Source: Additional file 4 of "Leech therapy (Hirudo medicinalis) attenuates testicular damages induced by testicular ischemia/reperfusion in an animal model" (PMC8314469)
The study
The authors twist the left testis of adult male rats by 720 degrees for 2 h, untwist it for 2 h, and test whether applying a medicinal leech (Hirudo medicinalis) to the scrotum affects the testis and sperm. The groups are sham-operated, torsion/detorsion (T.D), and torsion/detorsion plus leech therapy (TDL).

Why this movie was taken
It is the TDL example in a set of three sperm motility movies, one per group (sham, T.D, TDL). In this group a leech was applied to the left scrotum for 7 min, 30 min before detorsion. Sperm were released from the cut posterior part of the left epididymis into RPMI 1640 medium and kept at 37 °C for 10 min. The methods give phase-contrast microscopy at 400x for motility; no stain or fluorescent marker is described for this step. Single panel, a round microscope field with the printed label TDL. No scale bar or clock is visible in the two frames seen; frame interval and playback speed are not stated.

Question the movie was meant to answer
How do sperm from this group move, when sorted into progressive (PR), non-progressive (NP) and immotile (IM)?

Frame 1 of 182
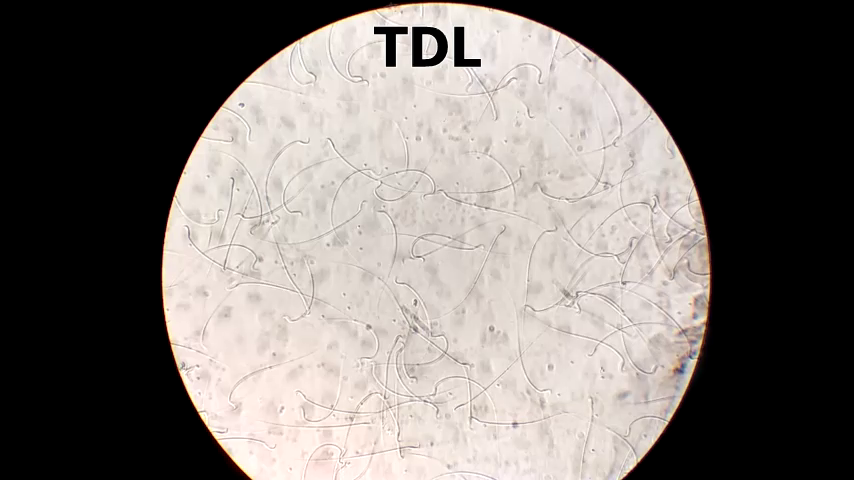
These are mature rat sperm released from the tail of the epididymis, each with a hooked head holding the DNA and acrosome, a long midpiece wrapped in mitochondria, and a thinner principal piece. Dynein motors in the axoneme burn ATP to slide microtubule doublets, and the sliding becomes bending waves that push the cell head-first. In rodents, sperm are stored quiescent and begin beating when diluted into warm medium containing bicarbonate and calcium.

Two hours of torsion followed by reperfusion can generate oxidants that damage the sperm's unsaturated membranes and mitochondria. These cells left the testis before the surgery, so any harm over these few hours probably reached them as stored, finished sperm, not through failed spermatogenesis. Leech saliva carries anticoagulants such as hirudin, and the test is whether treated animals' sperm still swim.

Here the population is dense and mostly structurally whole: hooked heads remain joined to long tails, many held in smooth arcs. Several sperm converge on small clumps of material, which could tether them and limit progress. One tail carries a round body, possibly a retained cytoplasmic droplet or adhering debris. Some tails fade, from beating or from leaving focus. A single frame cannot separate PR, NP and IM cells, since a bent tail may be beating or stalled.

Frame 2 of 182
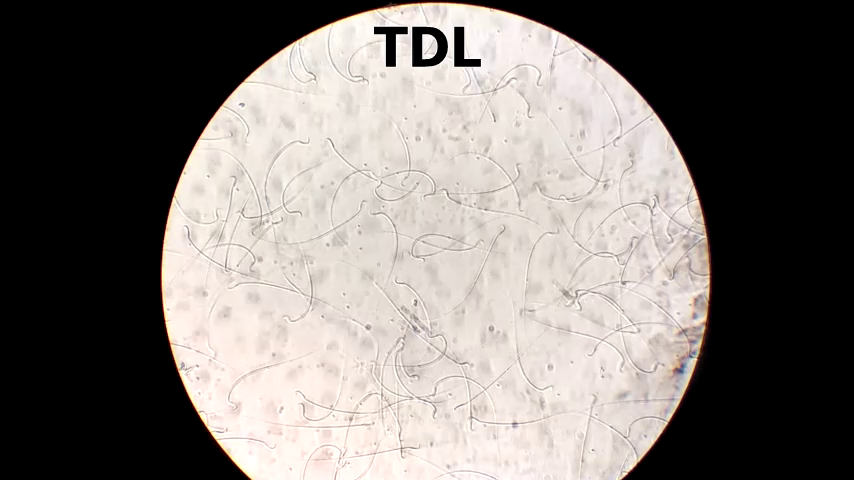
A subset of these sperm are beating, so their axonemes still have ATP and working dynein after the torsion and leech treatment. Near the right-hand clump, tails that spread in a nearly straight fan now bend into a clear arc. Toward the upper right edge, a long tail has flexed and come into sharper view, while another cell's hooked head now shows at the end of an arc that had faded out. That last change could be a short advance or a roll into focus.

Most heads have hardly moved, and many arcs, including the looped tail near the centre, keep almost the same shape. Bending without travel would fit NP cells, perhaps held by debris or the glass. However, the interval is unknown and probably short, so slow progress could be missed. Unchanged cells may be immotile or caught at a similar beat phase. No cell can yet be called PR with confidence.

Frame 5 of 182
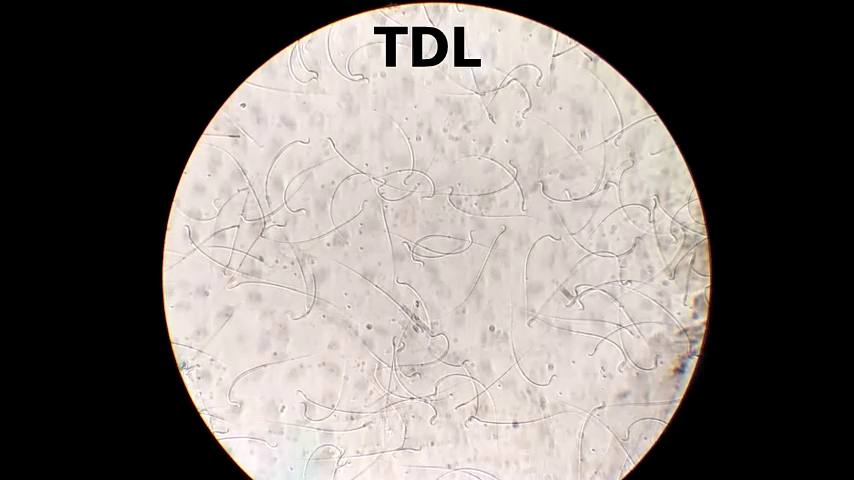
Several sperm are making large, whole-tail bends, so their axonemes are still sliding doublets. In the left cluster, one arched cell swings almost straight within these few frames, and its hooked head blurs. Above the central debris, a sperm with a curved front end becomes nearly straight from head to tail. Such changes could be reversing bends, with dynein activity switching sides, or a curved cell rolling until its bend is seen edge-on.

Below the left cluster, another sperm goes from a long arc to a straight streak, then only a short blurred segment. It is clearly active, but it is leaving the focal plane, so its forward progress cannot be measured.

The looped tail near the centre now opens into a wider lens shape, so it is not frozen as the last note suggested. Other cells, including the long arc at lower left, hold both shape and position and look immotile so far. The visible movement is mostly flexing in place, consistent with NP cells, and no clear PR track has appeared.

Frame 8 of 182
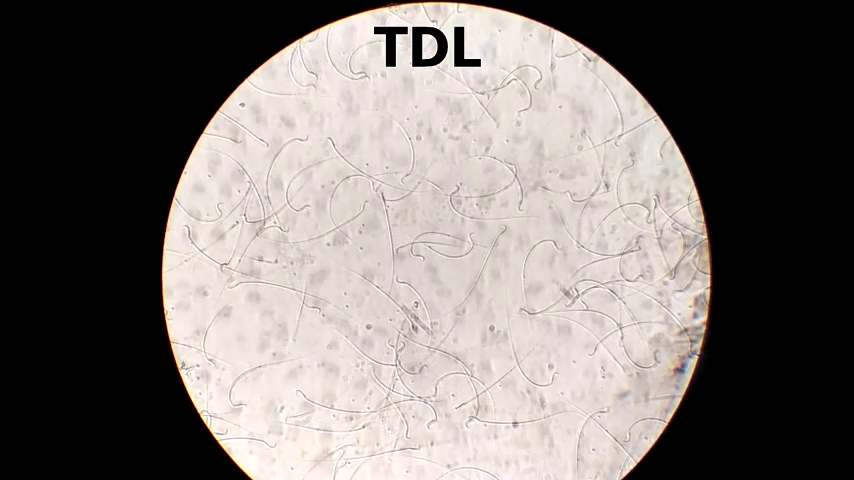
Active sperm are beating in three dimensions, so they weave through the focal plane. The cell below the left cluster, last seen as a blurred segment, returns as a long arc with its hooked head sharp at the end. Nearby, two crossing sperm are partly out of step: the arched one straightens and points away from the cluster, while the front of the other curves the opposite way. The straightened front sits slightly further from the cluster. This could be a short advance, but unbending explains much of it and the head blurs, so neither cell gives a secure PR track.

Beside the central debris, a tail held in a tight loop springs open into a shallow curve within a frame or two. Probably dynein-driven sliding reversed or relaxed there while the debris hindered travel.

The "looped tail" near the centre looks more like two overlapping sperm, since separate hooked heads lie at opposite ends; their crossing changes as at least one flexes. The long lower-left arc and several other cells hold their shape and place, strengthening the IM reading for them.

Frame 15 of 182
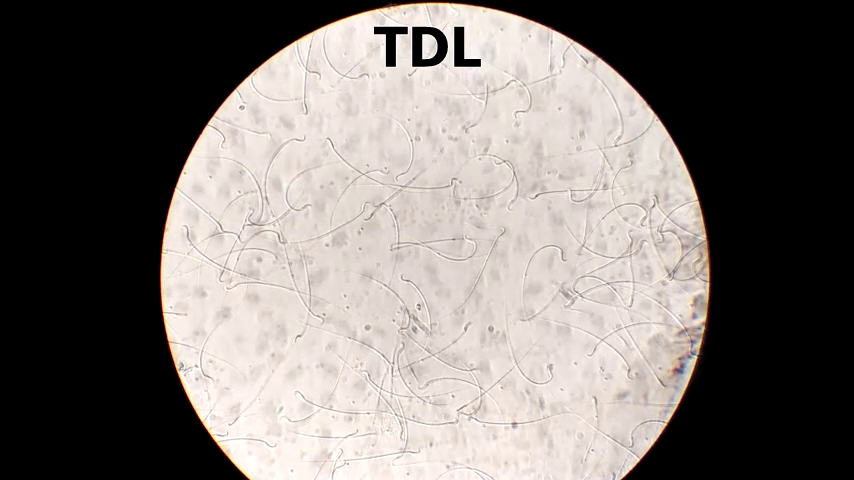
Several sperm complete large bends within these few frames, which requires a continued ATP supply to the axonemal dyneins. The clearest is the cell below the left cluster: its arc fades, straightens, then re-forms with almost the same curve, as expected for one beat cycle. Its hooked head ends slightly further along its own direction, by only a small fraction of body length. That makes it a candidate for slow progress, though a shift in tilt or focus could look the same.

The long lower-left arc, which earlier notes read as immotile, leaves focus and is replaced by a long, nearly straight tail in the same area. It is probably the same cell, so that IM reading was too hasty. Beside the left cluster, another sperm's tail swings and curves while its head stays near one spot, fitting NP motion. Other arcs, including the hooked cell to the lower right of the central debris, still hold shape and place, so this group is a mixture of beating and quiet cells.

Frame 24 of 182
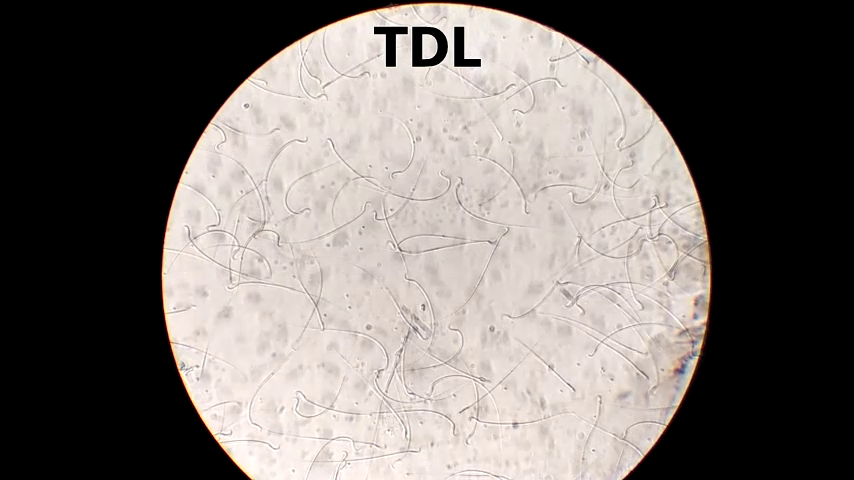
Several sperm are still cycling through deep bends, so dynein sliding continues, but this activity moves heads from side to side more than forward. At lower left, the nearly straight cell bends back into a long arc and its head swings sideways without a sustained advance. This supports its being the same beating cell, not an immotile one. The arc just above it straightens early, holds that form for several frames, then fades from focus.

The hooked cell to the lower right of the central debris was wrongly grouped with the quiet cells: it holds its curve for much of the interval, then gives way to a straight tail in the same area, probably the same sperm. A neighbouring arch opens at about the same time. Such pauses could reflect slow or intermittent sliding, so a still arc needs longer observation before it is called IM.

Several upper-left arcs barely change and remain IM candidates. The flexing cells mostly fit NP; none shows a secure PR track.

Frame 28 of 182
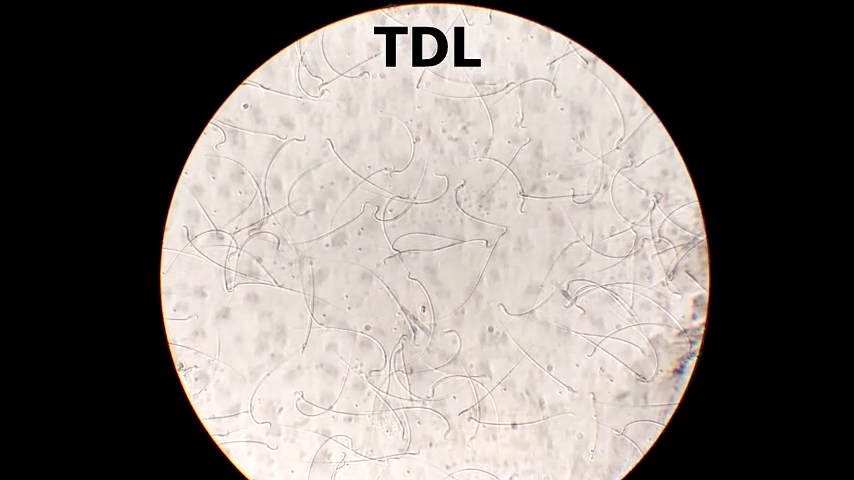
Several sperm switch quickly from a bent to a straighter shape and then hold it, so their beat looks uneven, with a fast stroke and a pause. In the left cluster, an arched cell uncurls within two frames, its hooked head swinging out from the cluster, then stays extended. Just below and to the right, a blurred front end comes into focus as a nearly straight midpiece and head, and also stays put. Dynein sliding probably switches sides in a burst, then stalls before the next reversal; low ATP, altered calcium or contact with the glass could each cause that.

The lower-left arc keeps its deep bend while its head creeps sideways, a slow swing rather than travel. Farther out, a cell near the field edge bends into an arc and fades within four frames, so beat rates differ between neighbours.

Some upper-left arcs still barely move and remain IM candidates. The active cells again fit NP, with no sustained forward track.

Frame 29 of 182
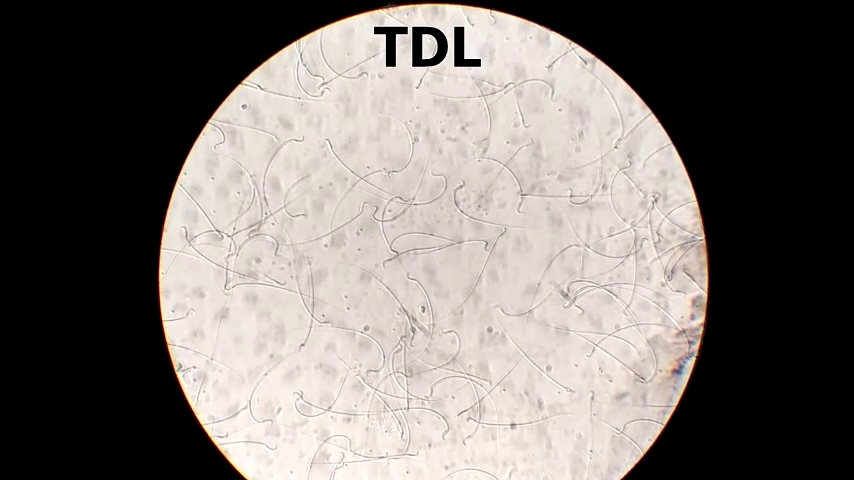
Neighbouring sperm are at different points in their beat, so each axoneme is running on its own rhythm. Just below the left cluster, a faint curved tail gives way in a single frame to a long, nearly straight one in the same place, probably the same cell making a fast stroke while partly out of focus. At the lower-left edge a straight front segment bends into an arc, and farther up a hooked head is lifted sideways without clear forward travel. Over the same step, the deep lower-left arc and the crossing arches of the left cluster barely change.

The extended cell in the left cluster now lies at a different angle with its front end in nearly the same spot, so the hold noted last time was only a pause. A straight cell also reaches further into that cluster from above, which could be a short advance or a rise into focus. Most of this activity still fits NP.

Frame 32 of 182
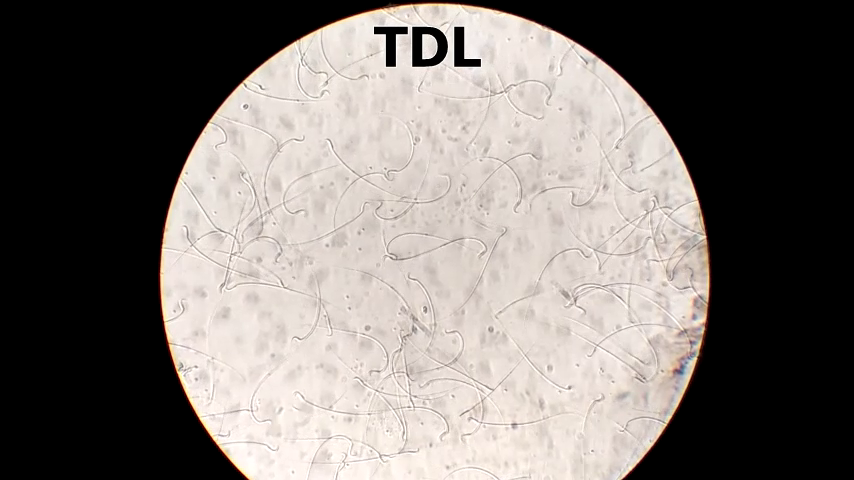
Below the left cluster, two neighbouring sperm make lateral strokes over these four frames. The nearly straight cell sweeps its front end away from the cluster, while the cell beside it deepens its curve and lifts its hooked head back toward it. Both strokes run smoothly from frame to frame, as expected for dynein sliding building a bend, and neither cell makes clear headway, so both still fit NP. In the upper right, another straight cell bends into an arc with its head swinging sideways.

The deep lower-left arc holds its shape and its head stays put.

Three cells that had held their curves, one at lower left and two near the centre, vanish together in the last frame. Independent beats are unlikely to coincide like this; the field jolts slightly at this step while staying in focus, so camera shake with a video-compression refresh of stale detail could explain it. This weakens my earlier reading of sudden strokes and pauses as true dynein stalls, and makes still arcs poorer evidence for IM.

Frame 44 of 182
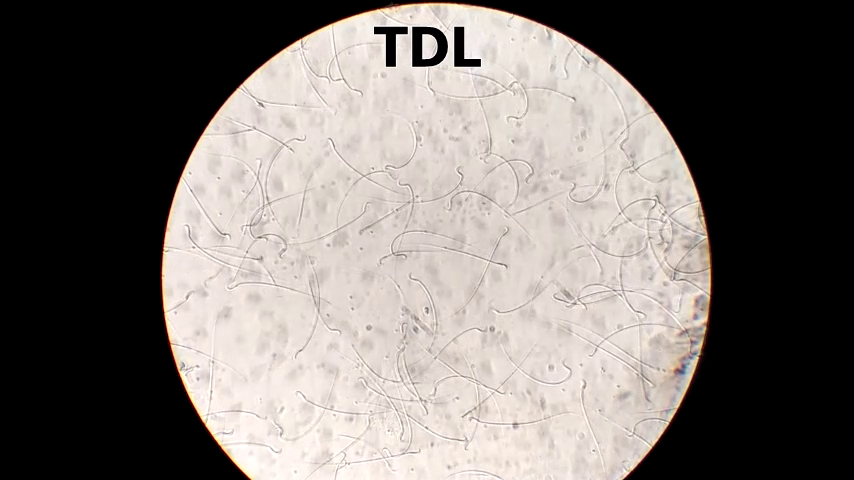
The active sperm keep turning ATP into bends without gaining ground. Below the left cluster, one of the two crossing cells deepens its hook, then sweeps its front end down into a nearly straight line, while its neighbour mostly holds position. This smooth bend and release fits one stroke of dynein sliding, and the head ends only slightly displaced, so both still fit NP.

In the central pair, the right-facing sperm straightens while the other keeps its bend, which supports two independent cells.

An arched cell in the left cluster straightens and the deep lower-left arc disappears together in the last step, much like the joint disappearances at frame 32. Video compression may be holding and then refreshing detail, so their apparent speed is unreliable.

Several sperm in the upper centre, including the near-circular arc and its straighter neighbour, look the same after both updates. They are now stronger IM candidates, though tethering or brief quiescence remains possible. No PR track is secure.

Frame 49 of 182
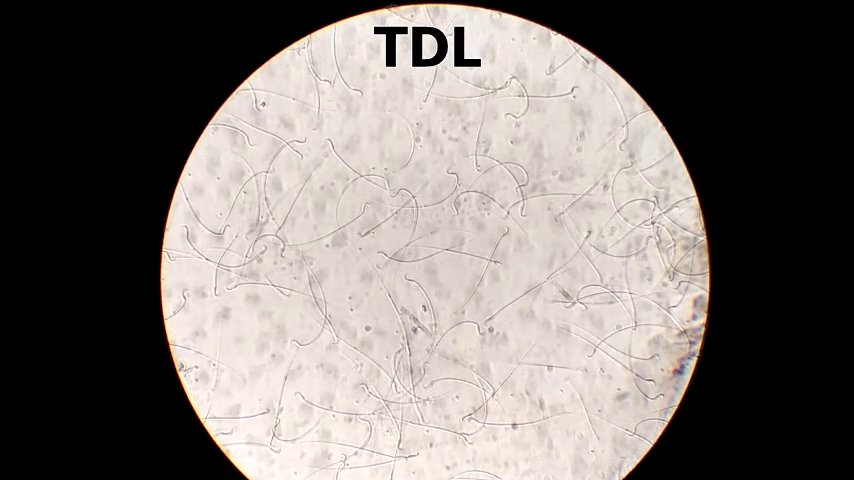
Several sperm complete bend reversals over these five frames, which points to dynein sliding switching from one side of the axoneme to the other. In the upper right, a sperm whose front end curved one way straightens and then curves the opposite way, its hooked head swinging sideways but barely advancing. Below it, a deeply hooked cell keeps its curve for two frames, blurs, and is replaced by a straight sperm with its front end farther inward, probably the same cell finishing a fast stroke partly out of focus. The straight sperm beside it keeps its head near one place while its front end bends into an arc. These small head displacements still fit NP, although tethering cannot be excluded.

The near-circular upper-centre arc fades at its head end in the last frame, so my stronger IM reading was premature: it may have rolled or left focus. Its straighter neighbour remains an IM candidate. No cell shows a secure PR track.

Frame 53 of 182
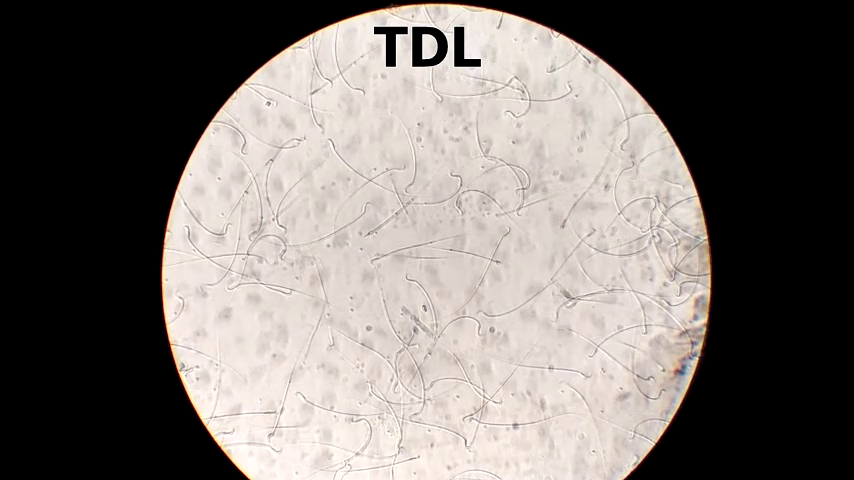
Several sperm are partway through smooth strokes, so dynein sliding is both releasing old bends and building new ones. Below the left cluster, one of the two crossing cells keeps its deep hook briefly, then uncurls into a nearly straight line. Its neighbour's front end curves while its head stays near one spot. At the cluster's outer side, a straight sperm gradually bends its front end outward and its head swings sideways. These three fit NP.

In the upper centre, the arc that had faded at its head end opens into a shallower curve, with a hooked head now sharp at its tip. It is probably the same cell, which supports dropping its IM reading, although rolling may contribute.

Near the lower-left edge, a nearly straight sperm's head creeps forward along its own axis in every frame, by a small fraction of body length. Unbending of its hooked front or a roll could add to this, so it is a better PR candidate than most but not yet secure.

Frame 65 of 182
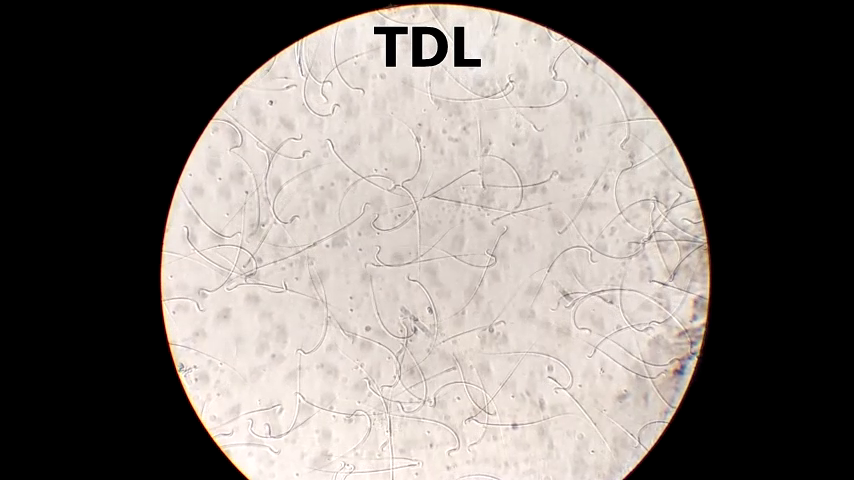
Several sperm go through bend formation and release over these twelve frames, so the axonemal dyneins still produce full strokes, yet net travel stays small. Right of the empty patch at lower left, a nearly straight front end comes into focus and then steadily curls into a hook; its head swings sideways and settles, while the tail behind barely shifts. Just below, the long straight sperm bends its front end into a deep J. Both strokes look like NP motion over this interval.

The PR candidate near the lower-left edge pauses: its head draws back as the front end hooks, then extends again to roughly where it began and holds. Part of its movement therefore belongs to the beat cycle, but it has not lost the ground it gained between its earlier straight phases, so PR stays possible.

At the left edge, a sperm curved one way straightens inward, then curves the other way, leaving its head further in. Bend reversal could account for that, so PR is unproven. The straighter upper-centre sperm remains unchanged, strengthening its IM reading.

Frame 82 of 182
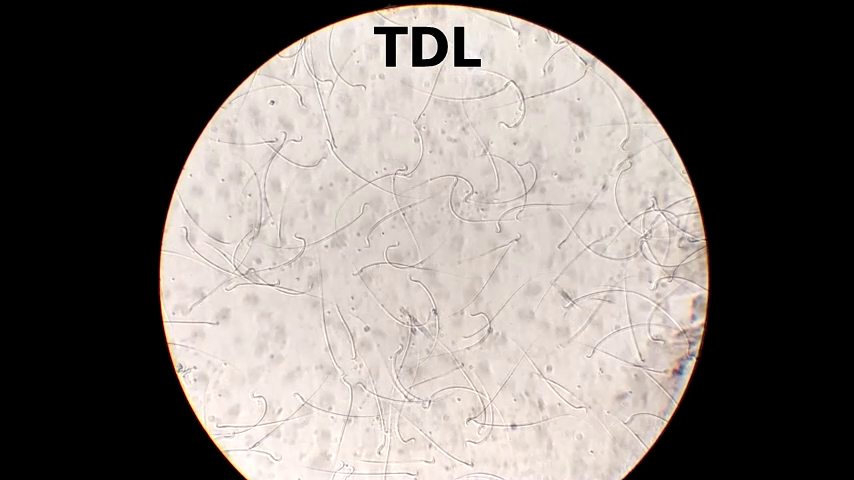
The two sperm right of the empty lower-left patch turn repeated bends into forward displacement. Their front ends straighten, swing apart, converge as one curls into a J, then reopen, and when they are straight their heads lie farther from the left cluster than in earlier straight phases. Comparing straight with straight removes most of the apparent gain from unbending. The cells cross, so identity is not certain, but both have moved the same way. Probably dynein keeps reversing the bend while each cycle pushes the cell along.

At the left edge, another sperm goes from arc to straight, back to an arc that lasts several frames, then straight again, with its head further in by about a fifth of its head-plus-midpiece length. In the upper left, a straight sperm has slid toward the still upper-centre cell by about three quarters of that length since the opening frames. These are slow PR candidates too.

The sperm below the empty patch keeps its hooked head and curved front end in place throughout, as does the straighter upper-centre cell; both remain IM candidates. The group therefore appears mixed.

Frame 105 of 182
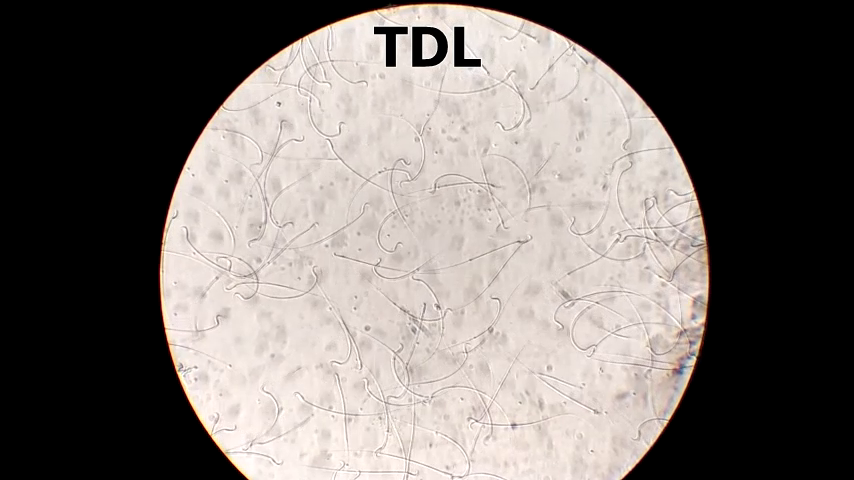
Several sperm complete bend reversals, so axonemal dyneins are still switching sides of the tail, and a few cells keep a little ground from each cycle. The two PR candidates right of the empty lower-left patch curl, straighten side by side near frame 97, then curl again; at that straight phase their heads lie about a seventh of a head-plus-midpiece length beyond the previous one. The step is small, but it continues the earlier displacement and does not reverse it.

At the left edge, a sperm bends its front slightly, straightens near frame 95 with its head a little further in, then curls the other way. Near the bottom left, another cell passes from one curve through straight to the opposite curve and holds it, which fits NP here.

Near the centre, a straight-fronted head creeps forward in roughly the direction that free particles drift, so swimming may explain only part of this. A sperm facing the other way advances against that drift, by about a quarter of its head-plus-midpiece length, which flow cannot explain and which supports slow PR.

The hooked cell below the patch and the straighter upper-centre sperm stay unchanged while neighbours beat, strengthening their IM reading.

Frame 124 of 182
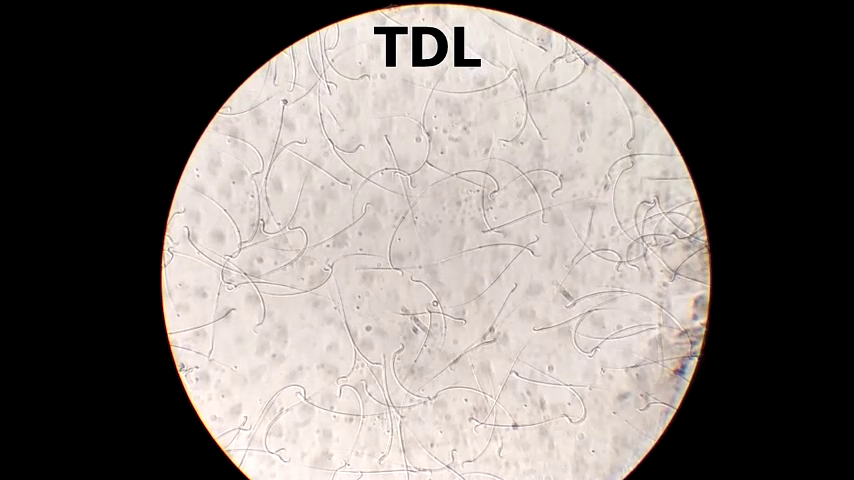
Full strokes continue, so dynein sliding is still both building and releasing bends. In the left cluster, a tightly arched sperm uncurls by frame 111, swings its head outward, then bends back more slowly, which fits NP. At the left edge, a hooked front end opens to straight, with its head slightly further in than at its last straight phase. Near the bottom left, a curved sperm straightens, its head again somewhat further along, and then curls over until its head nears the still hooked cell.

Another candidate for progress is the sperm pointing out below the left cluster. It starts nearly straight, bends sideways, and straightens again with its head further out by a modest fraction of body length. Comparing straight with straight reduces the contribution of unbending, and nearby particles barely shift, but crossing tails make its identity uncertain, so PR stays provisional.

The pair right of the empty patch bends and reopens, and near frame 120 the straighter cell has its head further on than at frame 106 by about a fifth of a head-plus-midpiece length. That fits slow PR continuing. The hooked cell below the patch still holds its shape and place, strengthening its IM reading.

